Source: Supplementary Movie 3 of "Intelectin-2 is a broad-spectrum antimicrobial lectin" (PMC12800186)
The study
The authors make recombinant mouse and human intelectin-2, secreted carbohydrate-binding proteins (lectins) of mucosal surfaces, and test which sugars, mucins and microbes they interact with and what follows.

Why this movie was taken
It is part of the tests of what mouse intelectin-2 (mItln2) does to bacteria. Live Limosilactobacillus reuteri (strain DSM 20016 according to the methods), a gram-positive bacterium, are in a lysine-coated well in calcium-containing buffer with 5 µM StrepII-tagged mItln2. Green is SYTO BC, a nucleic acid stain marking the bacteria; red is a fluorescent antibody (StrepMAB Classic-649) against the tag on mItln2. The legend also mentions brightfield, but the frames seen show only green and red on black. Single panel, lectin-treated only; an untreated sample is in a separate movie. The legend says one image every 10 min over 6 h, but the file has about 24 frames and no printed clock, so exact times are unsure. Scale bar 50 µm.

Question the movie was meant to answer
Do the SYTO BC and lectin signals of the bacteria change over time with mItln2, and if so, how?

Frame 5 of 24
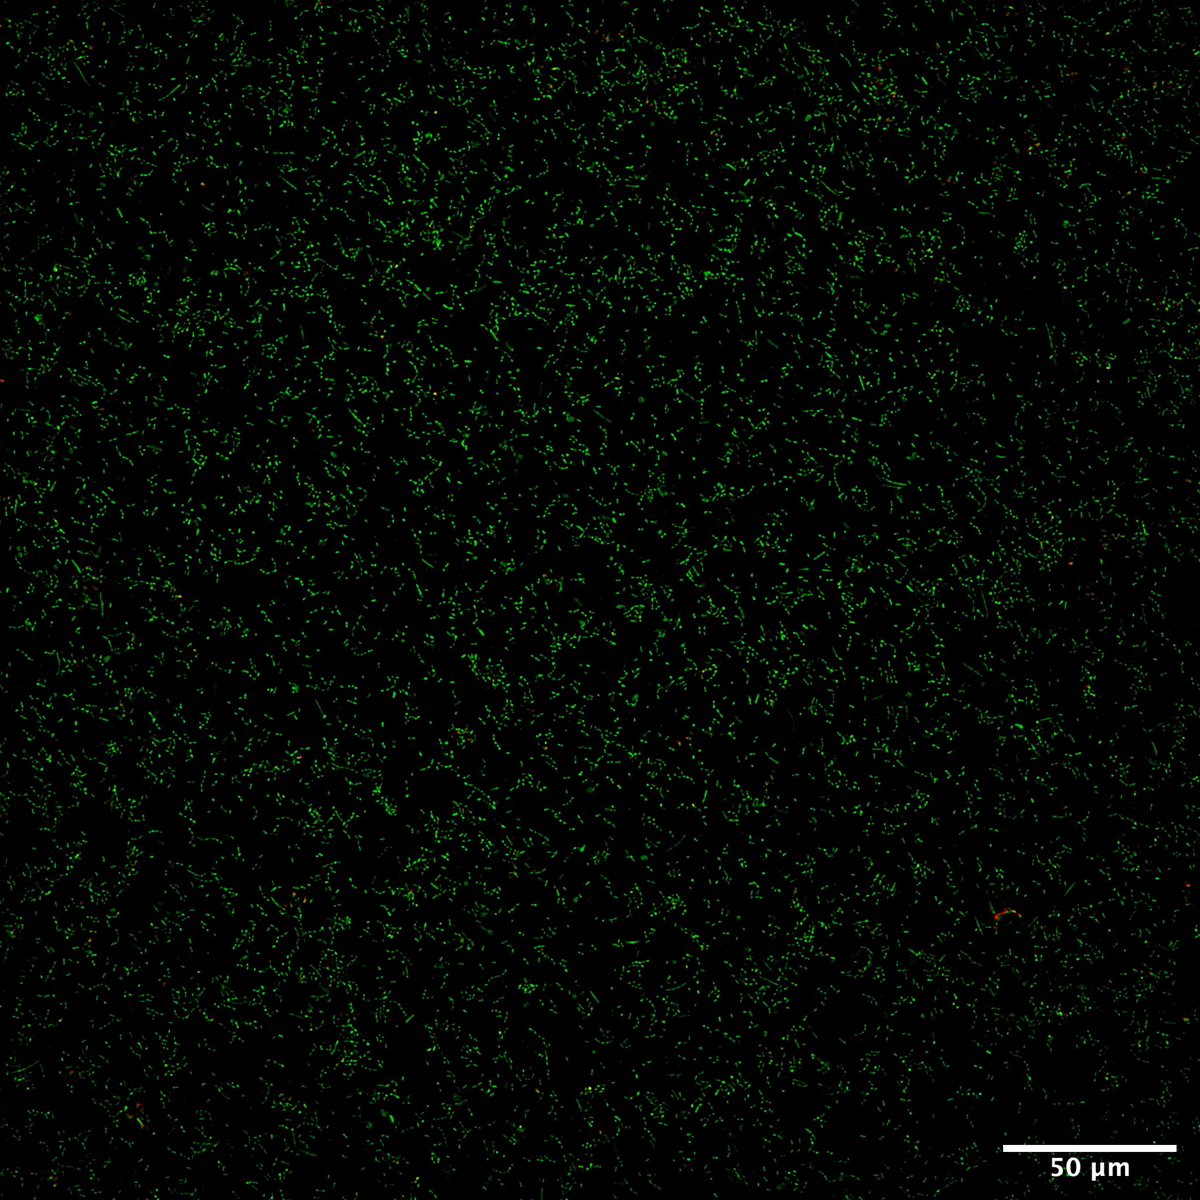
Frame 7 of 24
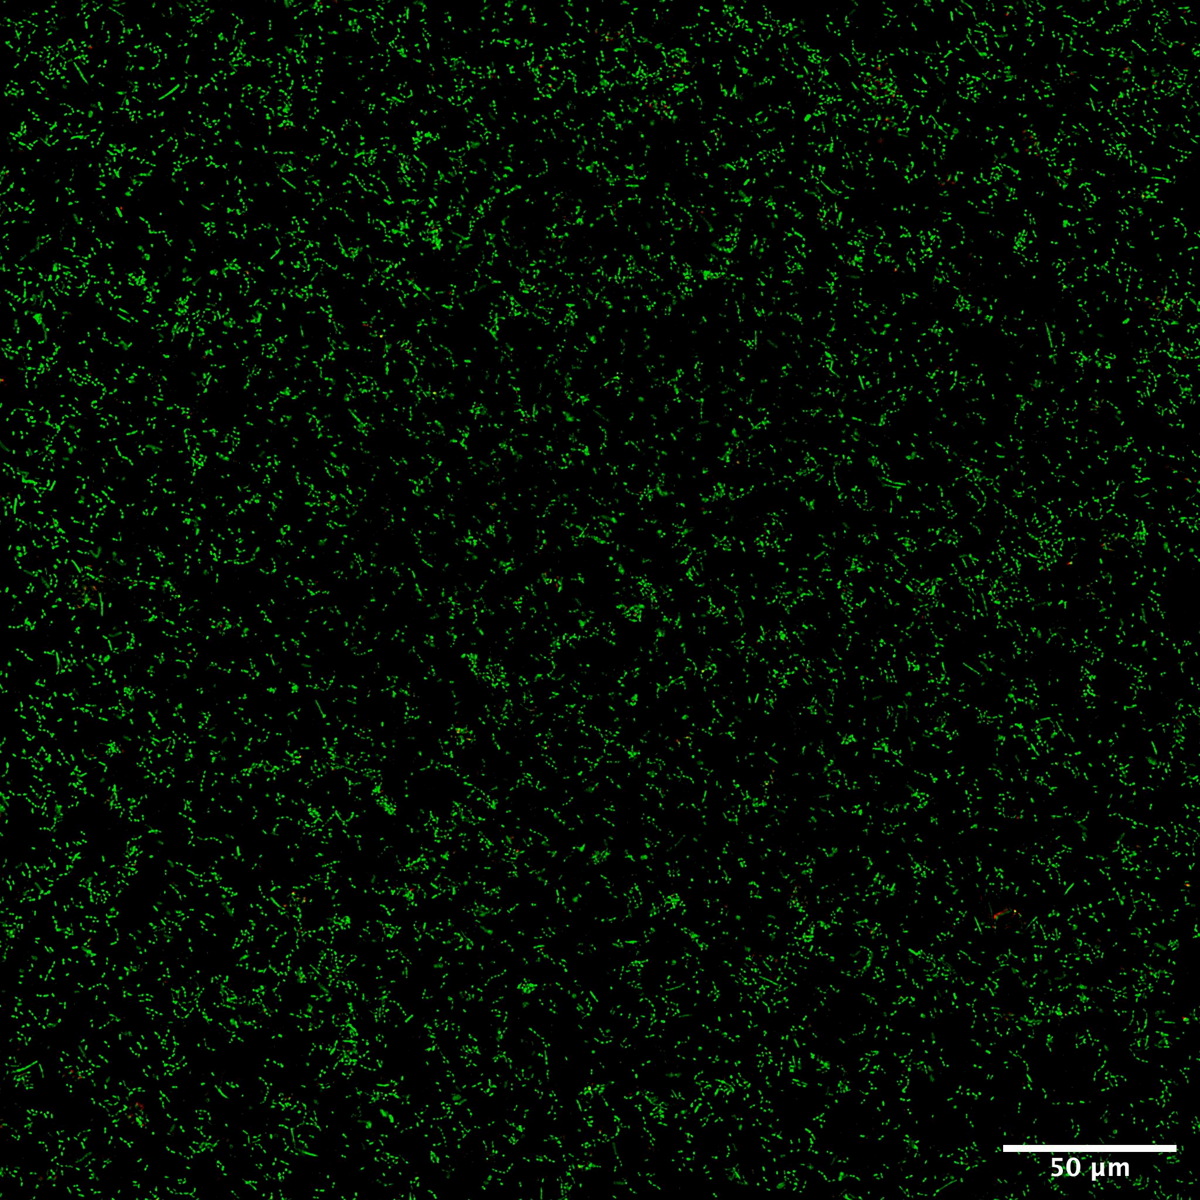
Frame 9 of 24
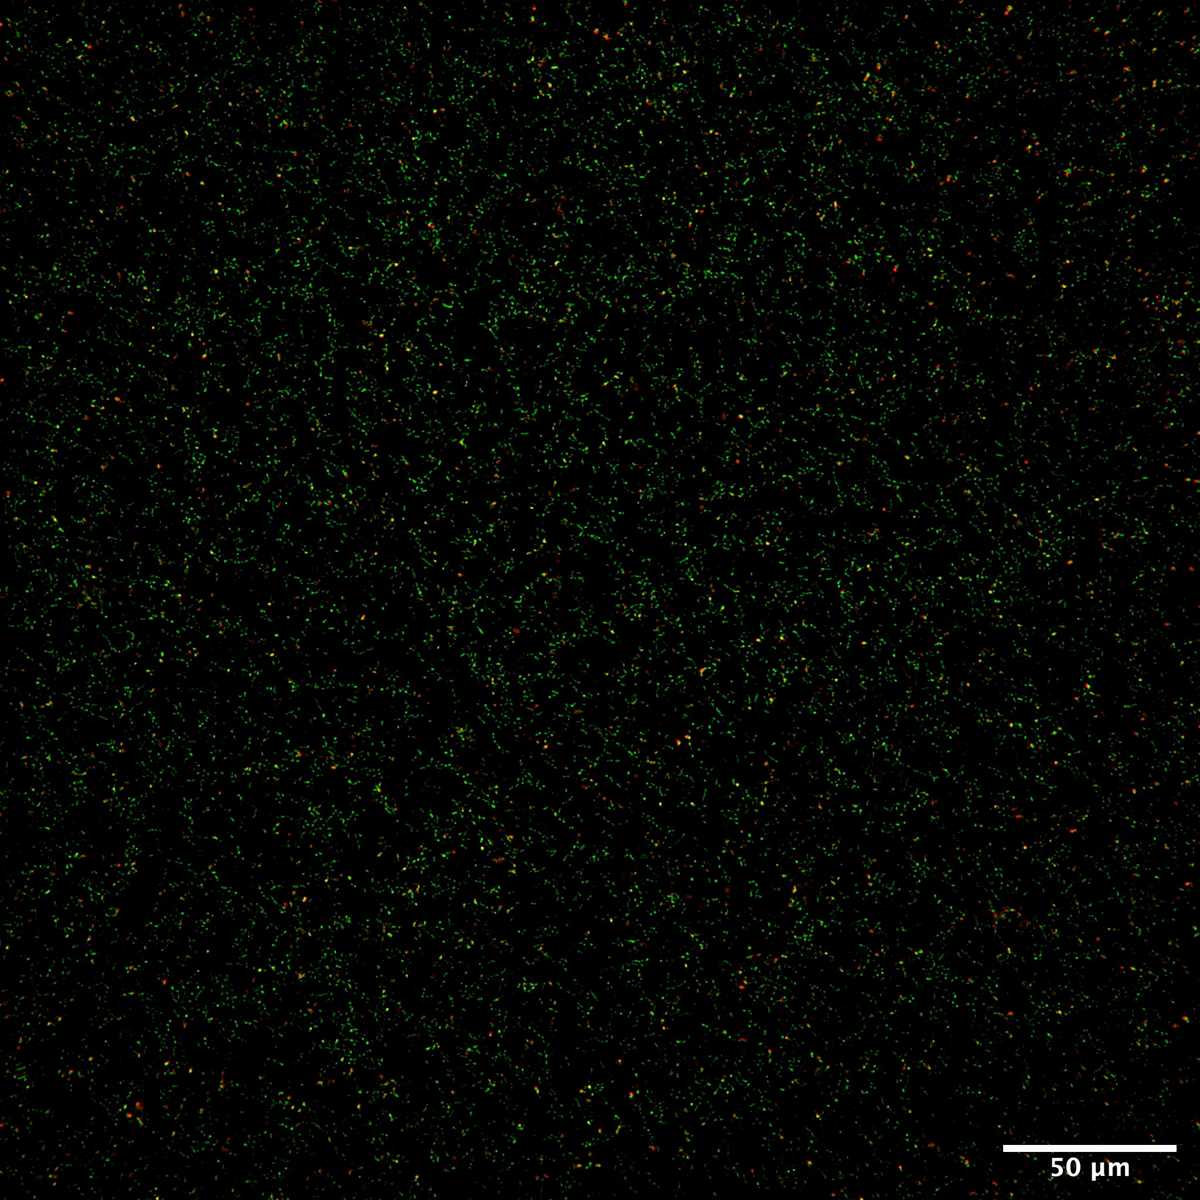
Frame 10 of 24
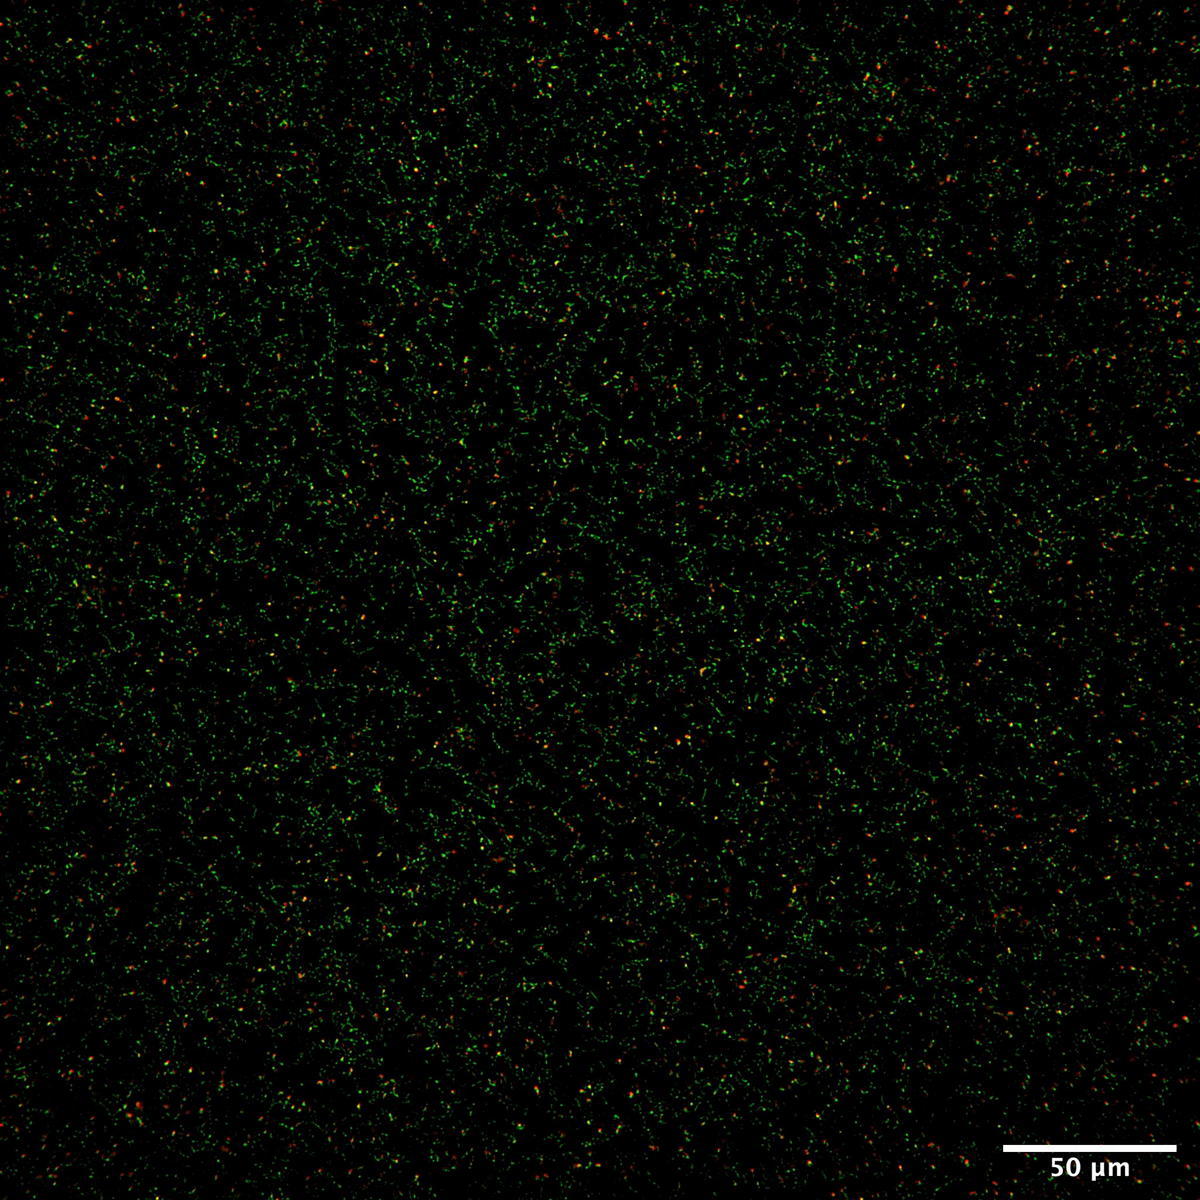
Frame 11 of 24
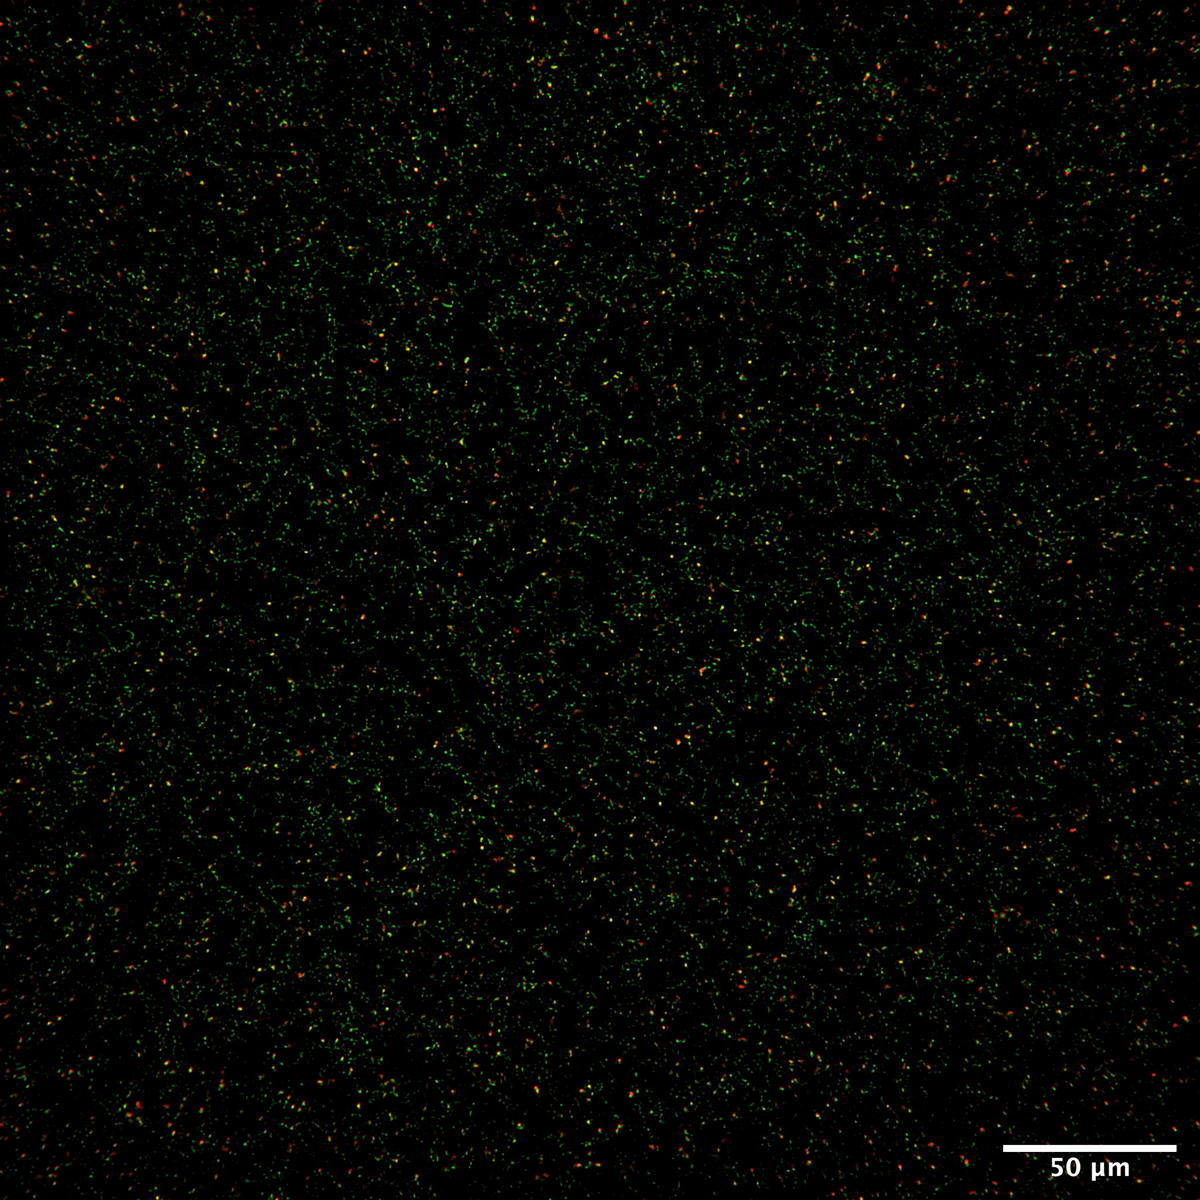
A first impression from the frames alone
MItln2-bearing bodies appear across the whole field within one frame step after a long quiet period. Seen: through frame 8 tag antibody marks few sites. In frame 9 marked spots are scattered over the whole field, and my notes count about 140 rising to 1,250, then about a third more in frame 10 and a plateau near 2,000. Known: a lectin at 5 µM would be expected to start binding exposed sugars soon after mixing, so a sudden field-wide onset is not simple saturable binding. Inference: three processes could give it. Coated bacteria could settle from the fluid, a focus step could reveal a layer already lying on the resident rods, or binding could be cooperative once walls change or lectin oligomerises. Refractile bodies gathering earlier in brightfield of part of this field and spots in former gaps favour the first two. About two thirds of the new spots overlie stained material, so in-place binding remains possible.

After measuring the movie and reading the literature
Sudden lectin burst is probably partly refocusing
Lectin-tagged spots seem to appear all at once across a bacterial layer, but at over half of the checkable sites something was already faintly visible one frame earlier and the focus looks different in the burst frame, so the burst is not good evidence of a sudden switch in binding.

First, what is missing: no z-stack or focus-locked series exists, so the cause of this burst cannot be settled from these files, and there is only one lectin-treated recording. Movie 2 is a crop of Movie 3 with brightfield added.

The burst itself is real in the pixels. Tagged spots go from 270 in frame 8 to 1786 in frame 9 and 2378 in frame 10, then level off near 3000. Of 2492 plateau bodies, 1508 reach half their final red at frame 9 and 693 at frame 10. Untreated bacteria show nothing like it.

The brightfield of Movie 2 shows what came before. At 236 sites free of stained bacteria at the start and later holding a refractile body, the share with a brightfield spot rises from 8% in frame 3 to 58% in frame 8, while red stays at 5% or less. At frame 9, 90% have brightfield, 63% green and 45% red. In one gap that I inspected, a dim grey string seen from frame 4 turns sharp and pink at frame 9. The green focus measure steps in the same frame.

My reading, at about 65%, is gradual build-up plus a change of focal plane, with some arrivals. Several measurements pull the other way. At 42% of those sites nothing was visible in frame 8, so late arrival is open for them. Brightfield at resident rods does not step at frame 9; its large fall is earlier. Green at all 360 red bodies barely changes, 18.2 to 19.2, so the joint jump belongs to gap sites only. Focus-like changes at frames 1->2 and 6->7 brought no burst. I therefore give real arrival 20% and delayed binding in place 10%.

For binding in place, resident rods are red-positive somewhat more often than random points, 14.1% against 10.2% at frame 24, but in every sampled frame at least 84.7% of 2838 rods are negative. Overlap with stained material is close to chance, 57% against 51%. Settling from above, and the nature of the bodies, remain inference.

The source paper displays the before-and-after contrast in Fig. 4D and describes ghost-like cells accumulating; the passages I read do not mention the step or focus. One caution: green at 496 resident rods chosen away from red bodies also drops at this step, 51.9 to 31.5, so some of the SYTO decrease for which the movie is cited may be focus. Flow cytometry supports that decrease separately. The burst should not be read as binding kinetics.

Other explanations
(1) Real arrival of many bodies in one or two intervals, with little role for focus, about 20%. For: 42% of 236 sites had no visible body in frame 8; counts keep rising through frames 10-12; no brightfield step at resident rods. Against: 58% of those sites were occupied already, and global focus measures step. (2) Delayed, cooperative or permeability-triggered binding in place, about 10%. For: brightfield precedes red; rods are enriched over random, 14.1% against 10.2% at frame 24; green at red bodies overall does not jump with red; the paper reports non-covalent oligomers. Against: in every sampled frame at least 84.7% of 2838 rods are red-negative, and at gap sites refractility and SYTO rise in the same step as red. Red at rods 'far from red' staying flat is not counted: those rods were selected for lacking red. (3) Missing frames or a late reagent change, about 5%: 24 frames against a legend of every 10 min for 6 h. No missing interval shown; could not be tested. (4) Pure display rescaling: unlikely, because new brightfield bodies appear too.

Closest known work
PMC12800186 (source; opened) is nearest: same recording; it shows late lectin-positive bodies and ghost-like cells, not the abrupt step or its tie to focus. PMC6657890 (opened, keyword passages): lectin agglutination and sedimentation of red cells and yeast; different cells, no bacterial time-lapse. PMC13420454 (opened, keyword passages): antimicrobial peptides absorbed rapidly by permeabilised E. coli; nearest lead for rival 2, but peptides and another bacterium. Seen only as abstract openings: PMC5943362 (focus control in time-lapse), PMC7796122, PMC9683900, PMC11084424 (galectins and intelectins with bacteria). Left as new: only the caution that this movie's burst coincides with a focus change; no new biology is claimed.

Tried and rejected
Lateral drift: 1.8 px or less throughout and about 0.5 px at the step. Movie 2 as a replicate: rejected by registration. Overlap with stain as proof of in-place binding: near chance, with modest rod enrichment. Rods far from red as proof that rods do not bind: circular, replaced by all 2838 rods. A green jump at all red bodies: looked for and not found, 18.2 to 19.2; it holds only for gap sites. A brightfield step at resident rods at 8->9: looked for and not found. Matching Fig. 4D panels to frames was visual only and gives no time calibration. Brightfield was approximated by the blue channel of a compressed colour movie.

